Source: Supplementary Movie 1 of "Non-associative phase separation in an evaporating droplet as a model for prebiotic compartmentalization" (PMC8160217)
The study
The authors let small water droplets containing two neutral polymers, polyethylene glycol (PEG) and dextran, dry on glass, and film how the polymers are distributed. The droplets are a cell-free model for conditions on the early Earth; other experiments add DNA or RNA.

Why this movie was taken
It is part of the basic description of the drying droplet, for one of two starting compositions ("Regime 1", 5 wt% PEG and 10 wt% dextran; no nucleic acid). The droplet starts as a single-phase mixture, on cleaned glass at about 22 °C and 55–65% humidity; the methods give 0.5 µl. Left: bright field. Right: fluorescence, with FITC-dextran (green) labelling dextran and Rhodamine B (red) labelling PEG-rich liquid. The methods name different microscopes for the two, so the panels may not show the same droplet. Printed clocks run from 0 to about 249, apparently seconds, over 122 frames (about 2 s apart on average). Scale bar 500 µm.

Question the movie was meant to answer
Does the distribution of the two polymers change as the droplet dries, and if so where, when and in what pattern?

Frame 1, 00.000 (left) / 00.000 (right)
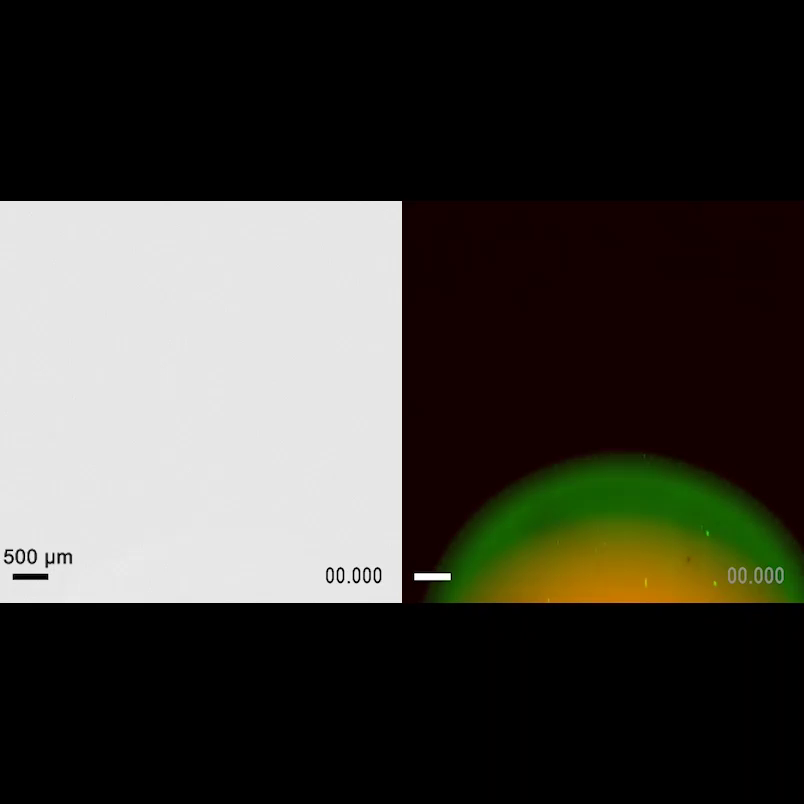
This system is a cell-free mimic of compartment formation: two neutral polymers, PEG and dextran, dissolved together in a water droplet drying on glass. Above a threshold concentration such polymers generally demix into PEG-rich and dextran-rich aqueous phases, because unfavourable contacts between long chains outweigh their small entropy of mixing. This mixture starts below that threshold, so water loss could carry it across. In sessile drops with a pinned contact line, evaporation is usually fastest at the thin edge and draws liquid outward, so the edge may cross first. The movie tests whether, where and when that happens.

At time zero the fluorescent droplet already occupies part of its field as a smooth cap, while the bright-field view shows no droplet yet, so the views were probably taken one after another as the drop was brought under the objective. FITC-dextran reaches the contact line and Rhodamine B starts about 1 mm further inward, but this is not evidence of dextran at the rim. Each label outlines an arc of about the same full-drop curvature, displaced along one direction, which fits a drop that moved between the two exposures better than a PEG core inside a dextran shell. The gradual transition, without a sharp internal boundary or microdroplets, fits a still-mixed solution. The few bright specks are probably debris or undissolved aggregates rather than a new phase.

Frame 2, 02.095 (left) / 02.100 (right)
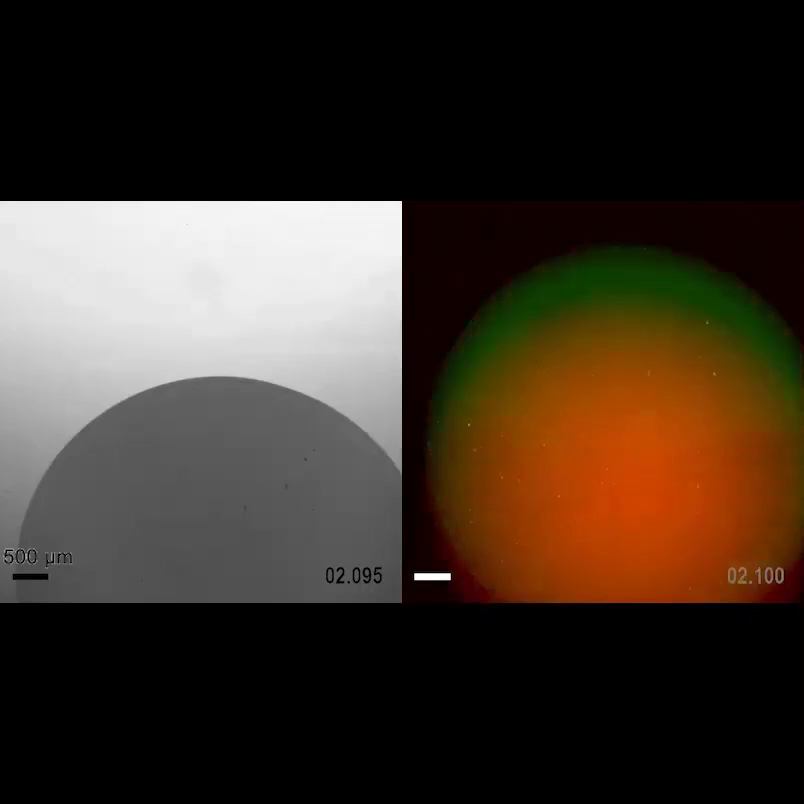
The polymer solution still appears to be a single mixed phase, and the large displacement in fluorescence is not droplet growth. The contact line and the embedded specks shift together by almost 3 mm without changing their spacing, so the droplet was probably recentred under the objective. In bright field, the newly visible droplet has a sharp contact line and a uniform interior, with no ring, internal boundary or microdroplets.

The band at the edge where FITC-dextran appears alone is not a dextran-rich layer. The two labels outline drops of similar size displaced by about 0.6 mm, so dextran label stands alone on one side and Rhodamine B spills past it on the other, as expected if the drop moved between exposures. FITC-dextran is also dimmer by about a third throughout the interior. Polymer could not leave or spread over millimetres in two seconds, so that fall reflects exposure rather than dilution. Neither label shows patches along the rim, and demixing is not yet evident.

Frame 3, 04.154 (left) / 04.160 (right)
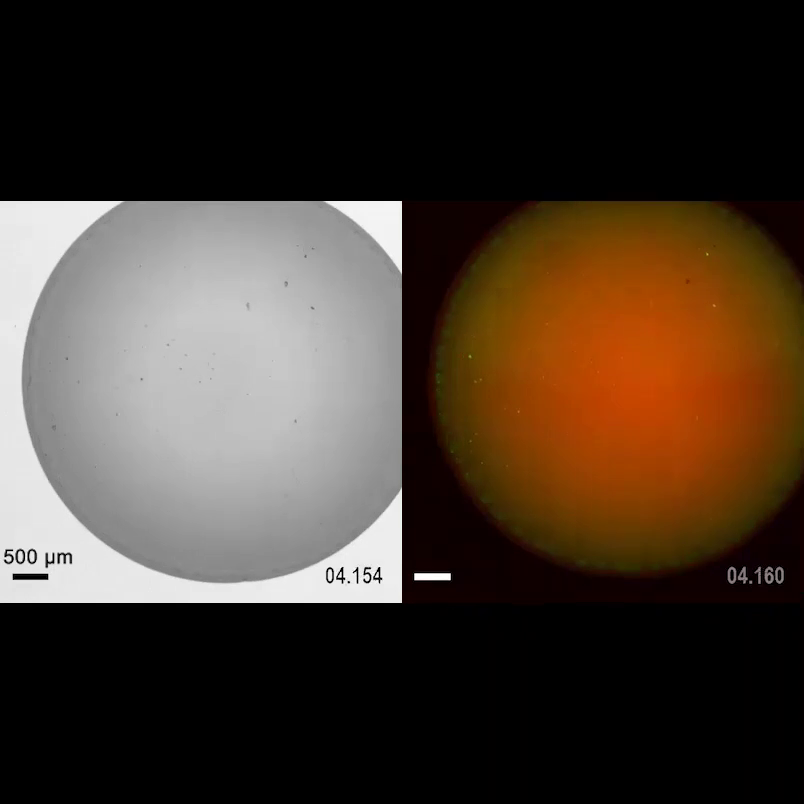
The first hint of demixing may be appearing at the contact line. FITC-dextran now forms small, discrete patches along the left and lower rim, just inside a faint Rhodamine B fringe, while the interior grades smoothly without microdroplets. Patches of this kind would fit dextran-rich droplets nucleating in the thinnest liquid. A drop about 5.5 mm across holding 0.5 µl would average only about 20 µm deep, so the edge could cross the threshold after little overall water loss. They are still faint and could be compression artefacts; the fringe could be glow or a small mismatch between channels. Bright field shows only weak texture at the edge, so persistence and growth are the test.

The contact line shows no clear movement relative to the embedded specks, so the drop appears pinned and both views have simply been recentred again. The broad one-sided dextran band has vanished now that the two labels overlap, as expected if it came from drop movement between exposures. Rhodamine B stays much brighter at the centre, while FITC-dextran is nearly flat across the same liquid. Drop thickness alone should act on both, so uneven illumination or detection of the dye probably adds to it, and the gradient should not be read as PEG gathered at the centre.

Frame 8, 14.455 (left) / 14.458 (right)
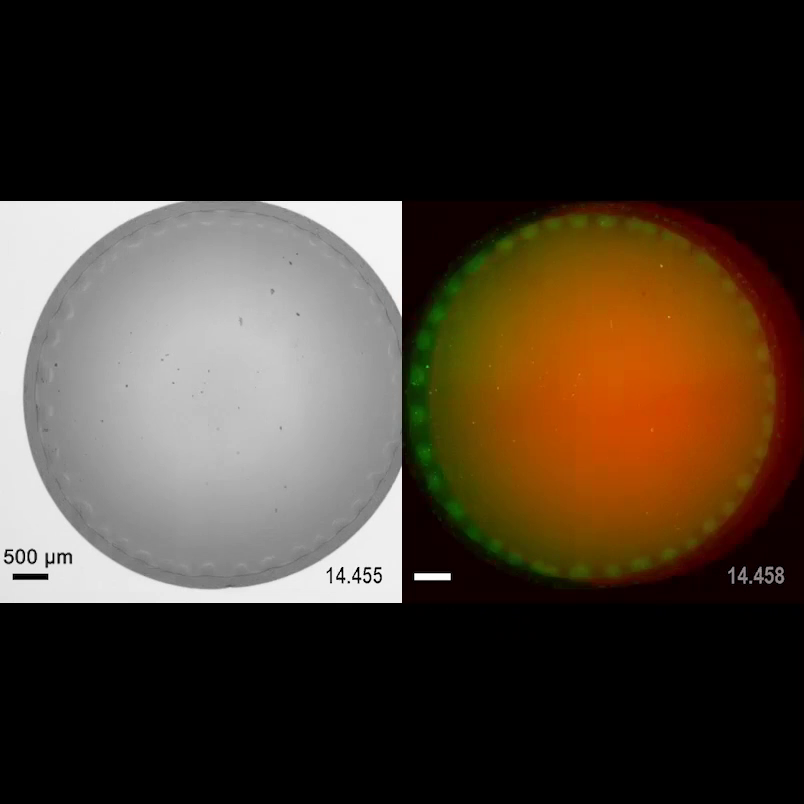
The droplet has begun to demix at its edge. The faint FITC-dextran patches persist, become fewer, wider and brighter, and now form a fairly regular chain of about 35 dextran-rich bodies, roughly 200 µm across, around the perimeter. They lie inside a Rhodamine B fringe, so PEG-rich liquid probably occupies the contact line. Bright field supports real phases, with lens-like scallops along a thin line inside the edge.

Evaporation probably took this thin liquid past the demixing threshold first, and coalescence plus dextran supply from the surrounding mixture could enlarge the bodies. Their spacing may reflect coarsening or a flow instability. The interior shows no microdroplets.

Against the embedded specks, the left contact line retreats by about 0.1–0.2 mm, mostly early in the interval, so pinning is incomplete. The opposing dextran and Rhodamine B crescents at this moment are an offset of about 0.4 mm between channels from drop movement, not polymer sorting across the drop.

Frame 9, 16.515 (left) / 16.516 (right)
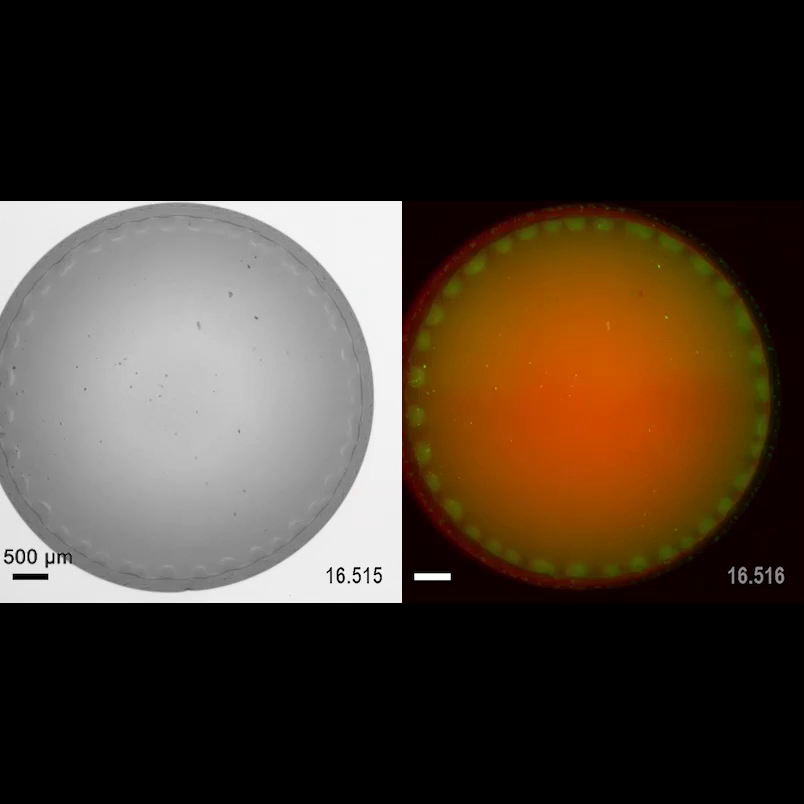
Demixing at the edge holds steady over these two seconds. Each dextran-rich body on the left rim can be matched to its predecessor, with the same spacing and embedded specks and no visible fusion. Coalescence or rearrangement is therefore slow here compared with the frame interval, probably because the bodies are viscous or held against the glass.

With the two channels better registered, the bodies show Rhodamine B as well as FITC-dextran. Either the dye partitions only partly, or mixed or PEG-rich liquid lies over them. The liquid between neighbouring bodies carries less FITC-dextran, which suggests local dextran depletion.

In bright field, the newly visible right rim has the same scallops inside a wavy line, about 150 µm from the contact line, so the edge pattern surrounds the drop. A Rhodamine B fringe also persists at top and bottom, supporting a PEG-rich margin, although residual, reversed channel offset exaggerates it on the left. The interior remains smooth, without microdroplets, and no further contact-line retreat is clear.

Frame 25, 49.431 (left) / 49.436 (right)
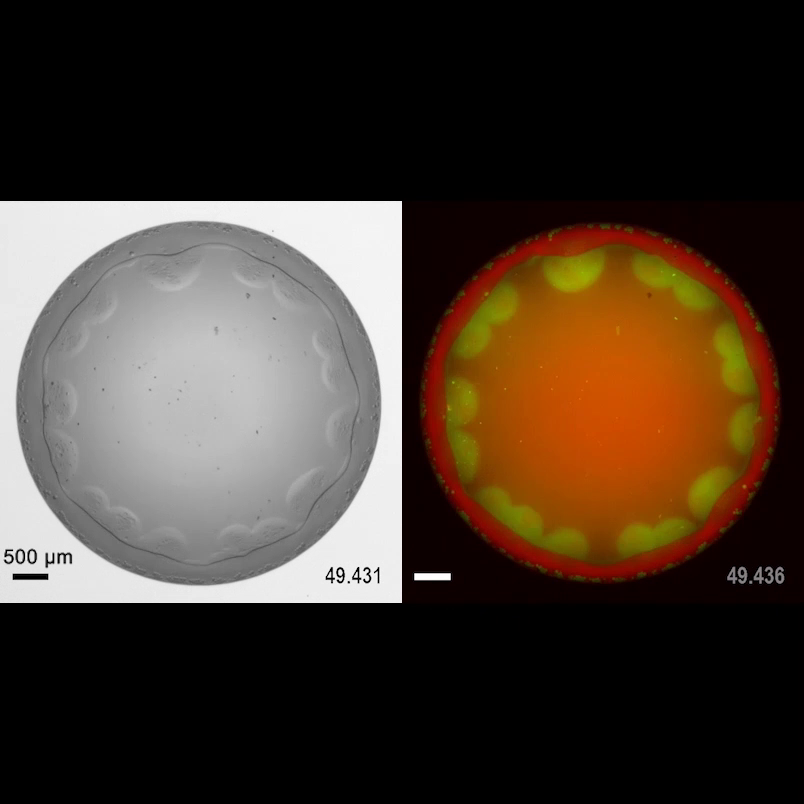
Demixing now moves inward from the edge, sorting the rim into a PEG-rich margin and a coarsening row of dextran-rich bodies. About 35 bodies become about 16, many 400–800 µm across. At the left and top, neighbours touch, form two-lobed pairs, then round into single bodies over several seconds. That shows liquid phases coalescing, with interfacial tension slowed by viscosity or glass contact. Small, dim domes also appear in gaps between them, so new dextran-rich bodies probably still nucleate, and growth probably also draws on dextran separating from adjacent liquid.

The Rhodamine B margin, now continuous and sharply bounded, confirms the PEG-rich phase. It widens from about 0.2 to 0.35–0.4 mm, its inner boundary matching the wavy bright-field line. Relative to interior specks, that boundary moves inward faster than the contact line, which resumes retreating by about 0.15–0.25 mm; the margin is therefore gaining area. FITC-dextran droplets, faint at 16 s, now stud the outer edge and stay on it as it retreats, leaving no visible residue. They are therefore probably secondary dextran-rich droplets within the PEG-rich rim rather than material stranded on the glass. The interior remains smooth, consistent with a composition still short of the threshold.

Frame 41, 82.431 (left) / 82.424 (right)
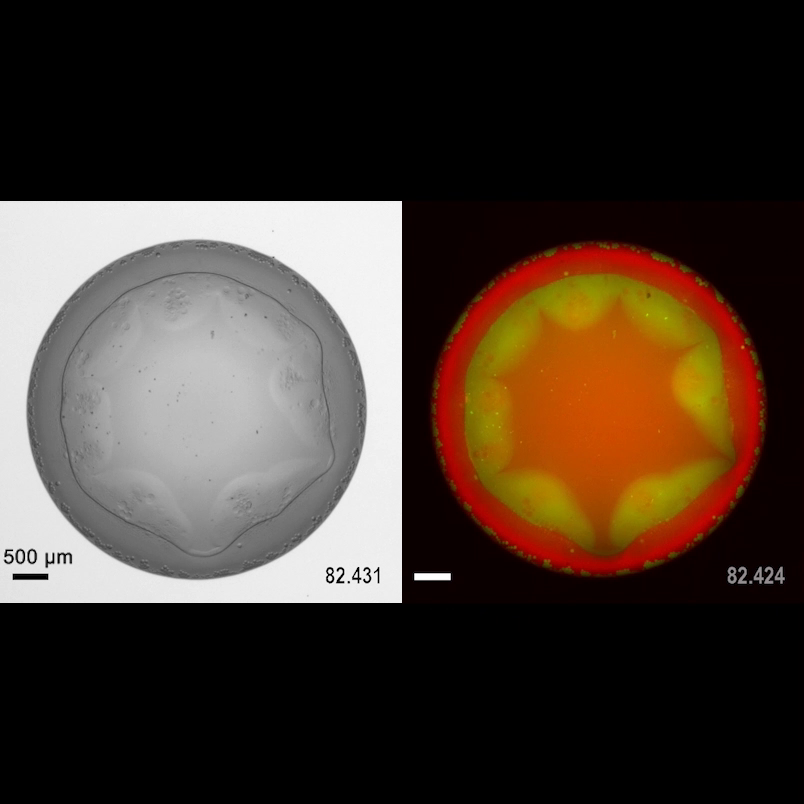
Dextran-rich bodies keep coarsening until they almost form a belt inside the PEG-rich margin. Neighbours fuse through two-lobed stages, reducing about 16 bodies to seven by roughly 66 s. The seven then spread along the margin, and by 82 s those along the upper and left sides touch, while gaps persist near the bottom and lower right.

The inner boundary of the margin becomes angular, with corners where mixed interior liquid still reaches it between bodies. It rounds where bodies meet, probably because interfacial tension can smooth a more uniform dextran–PEG interface. That boundary advances about 0.3 mm inward while the contact line retreats about 0.15–0.2 mm, so the margin widens to about 0.5 mm.

Rhodamine B patches and granular texture inside the bodies suggest trapped or newly separated PEG-rich droplets. The FITC-dextran droplets at the outer edge enlarge and still follow the receding contact line without visible residue, which fits liquid dextran-rich droplets growing there. The interior still shows no microdroplets.

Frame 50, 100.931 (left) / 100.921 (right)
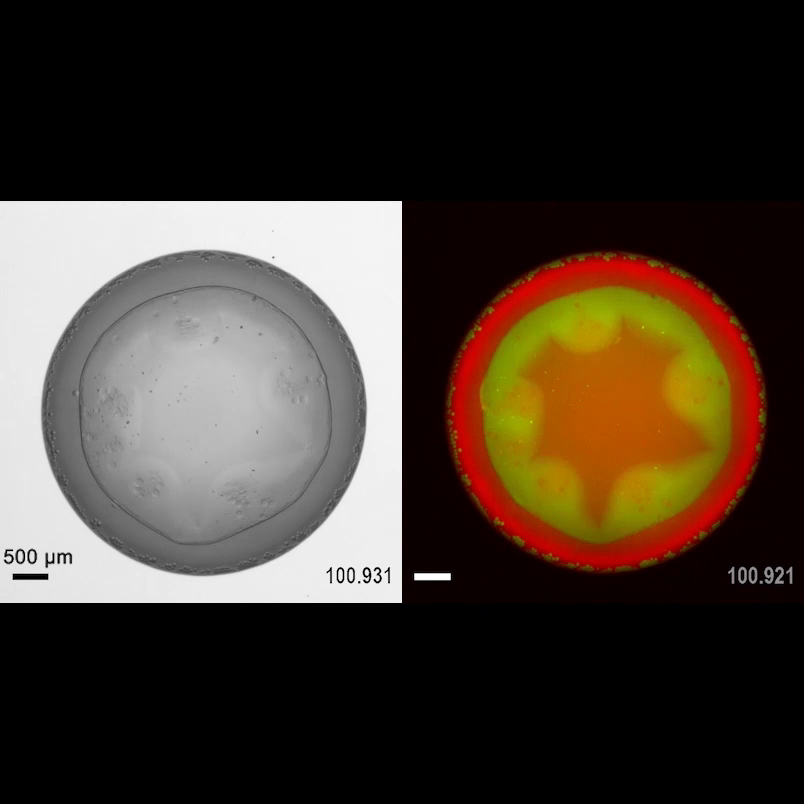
The dextran-rich bodies close into a continuous belt that separates the PEG-rich margin from the mixed interior. The last gaps, at the lower right and then the bottom, seal by about 90 s. Once sealed, the margin touches dextran all around and its inner boundary rounds, as expected if interfacial tension can now act on one uniform interface; a blunt bottom corner remains. The earlier bodies persist as lobes, leaving the interior star-shaped. The belt grows inward, and specks embedded in its upper part travel about 0.15–0.2 mm inward with it, so flow contributes alongside any dextran drawn from adjacent liquid. Most specks in the star's core scarcely move. FITC-dextran brightens at the end in belt, core and edge droplets alike, so this is a change of exposure rather than enrichment.

The lobes stay richer in Rhodamine B and hold rounded inclusions in bright field, which fits PEG-rich droplets within or above the dextran, although coarsening is not clear. The star's core still lacks microdroplets.

Relative to debris on the dry glass, the contact line retreats about 0.15–0.2 mm at the left and top but barely moves at the right, so local pinning makes shrinkage lopsided. The margin widens only slightly.

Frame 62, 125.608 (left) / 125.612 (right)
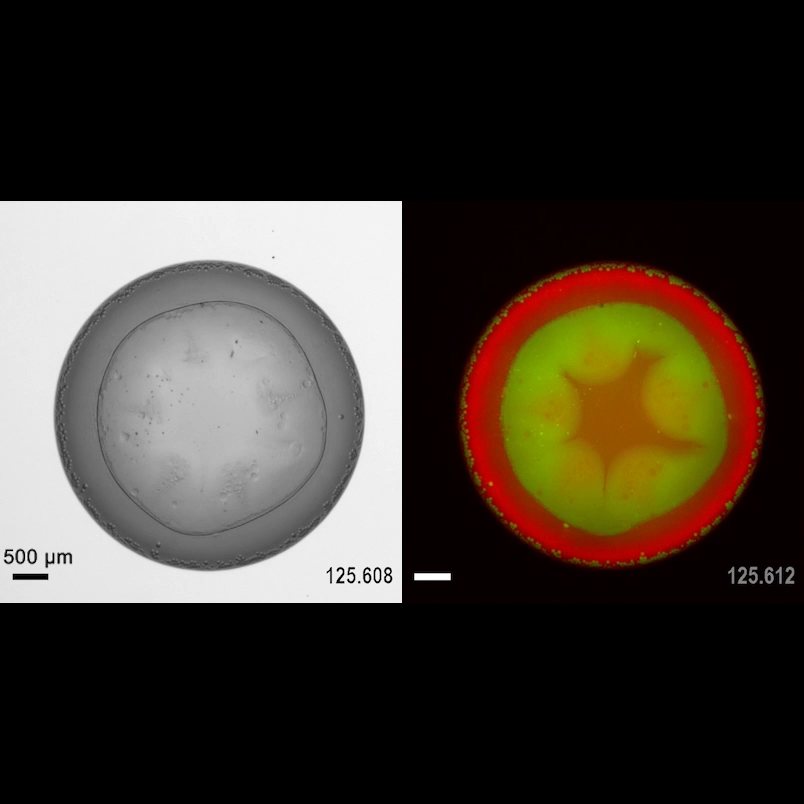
The dextran-rich belt is closing over the remaining mixed core, partly by flowing inward. The lobe fronts advance about 0.5 mm at the left and top and about 0.3 mm at the right, carrying their clusters of inclusions, too far for polymer diffusion in 25 s. Specks in the belt drift inward by about 0.2 mm, whereas most specks in the core move by less than 0.1 mm. The belt therefore probably slides over or displaces almost still liquid, unless those core specks are resting on the glass. Advance is greatest where the contact line again retreats about 0.15–0.2 mm, while the right stays nearly pinned; capillary flow linked to that retreat may drive it.

The core shrinks to a small star with its arms squeezed into slits between lobes. These cusps persist and lack a sharp bright-field line, suggesting little interfacial tension between core and dextran. The belt's boundary with PEG, by contrast, stays sharp, and its bottom corner rounds.

The PEG-rich margin widens from about 0.53 to 0.6 mm. A few FITC-dextran droplets from the edge now lie within it or against the belt, so some probably migrate inward and may join it. The core still shows no microdroplets.

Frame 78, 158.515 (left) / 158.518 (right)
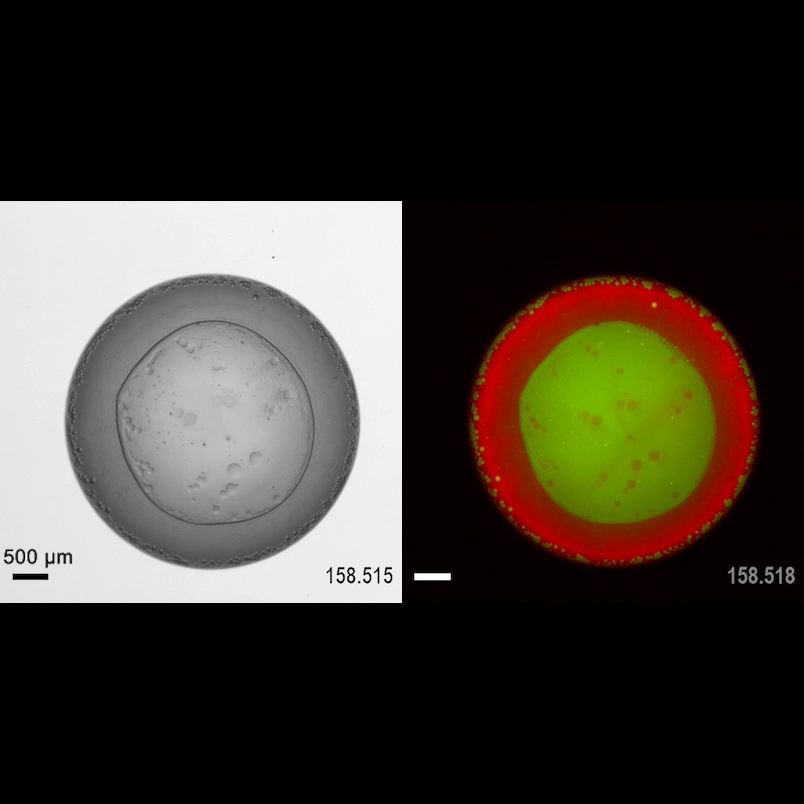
The mixed core has now been consumed, leaving a single dextran-rich pool inside a PEG-rich ring. The closing is lopsided: the left and upper lobes advance by about 0.4–0.5 mm up to 148 s, and a speck in the left belt is carried nearly 1 mm inward, while the right lobe advances about 0.3 mm and the lower-right front hardly moves. The star shrinks to a small triangle by about 148 s and a trace by 158 s, slightly off centre toward the slow-moving right-hand lobes. The core keeps its cusps to the end and never rounds into a droplet, supporting little interfacial tension with the surrounding dextran.

Within the pool, PEG-rich inclusions now clearly coarsen: fine clusters and diffuse Rhodamine B give way to fewer discrete droplets, some about 150–175 µm across. Further demixing and coalescence probably clear PEG from the surrounding dextran. Inclusion positions match between panels, so both show the same drop.

The pool narrows from about 3.2 to 2.8 mm, faster than the contact line retreats, widening the PEG margin by roughly 0.1 mm. Water loss and redistribution of liquid could both contribute. Its boundary develops a corner on the left, suggesting uneven retreat over the glass.

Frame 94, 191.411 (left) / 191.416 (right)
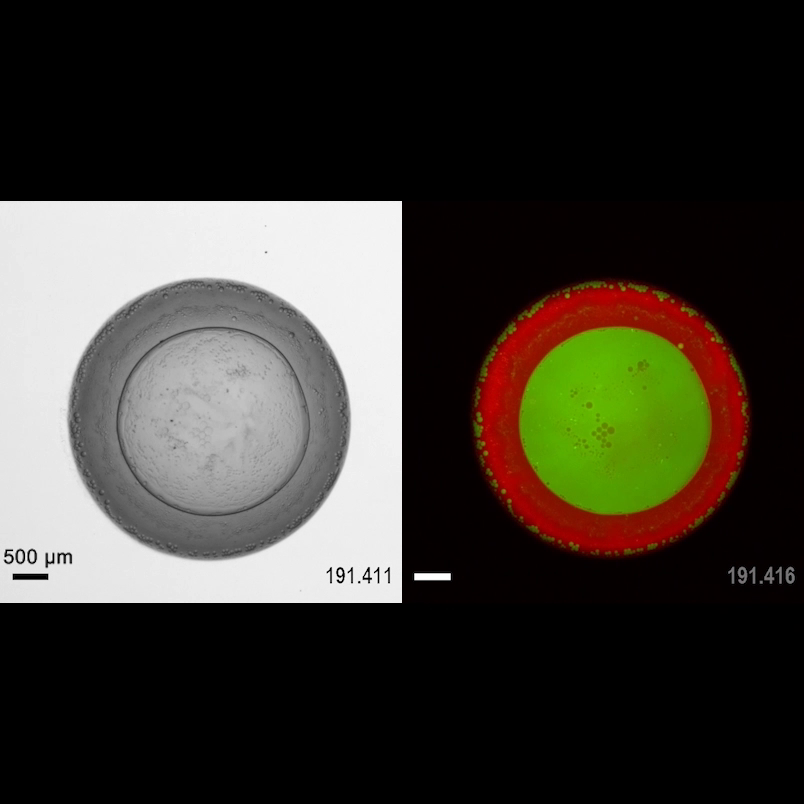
The dextran-rich pool first fills with more PEG-rich droplets, then rapidly clears them. Visible inclusions roughly double, from about 40 to 80, by 183 s, many of them small, so PEG is probably still separating inside the pool. Meanwhile they converge from all sides, and neighbours right of centre merge into one large droplet at about 173 s. It grows to about 0.35 mm, loses its sharp edge at about 181 s, spreads into a diffuse Rhodamine B patch and fades by 191 s. PEG-rich liquid is the less dense of the two phases (PMC6465328), so inclusions probably rise toward the pool's top, and the large one may have opened into a thin PEG layer there. Smaller inclusions surround the patch, then mostly vanish between 183 and 191 s, leaving a few clusters in a more uniform FITC-dextran pool.

The pool's left corner rounds within about 6 s, so that interface was not firmly pinned. The pool shrinks to about 2.7 mm, but the drop shrinks too, and the margin stops widening. From about 165 s fine FITC-dextran flecks and a scalloped granular band appear mid-margin, consistent with evaporation driving secondary demixing in the PEG-rich phase. Edge deposits coarsen further.

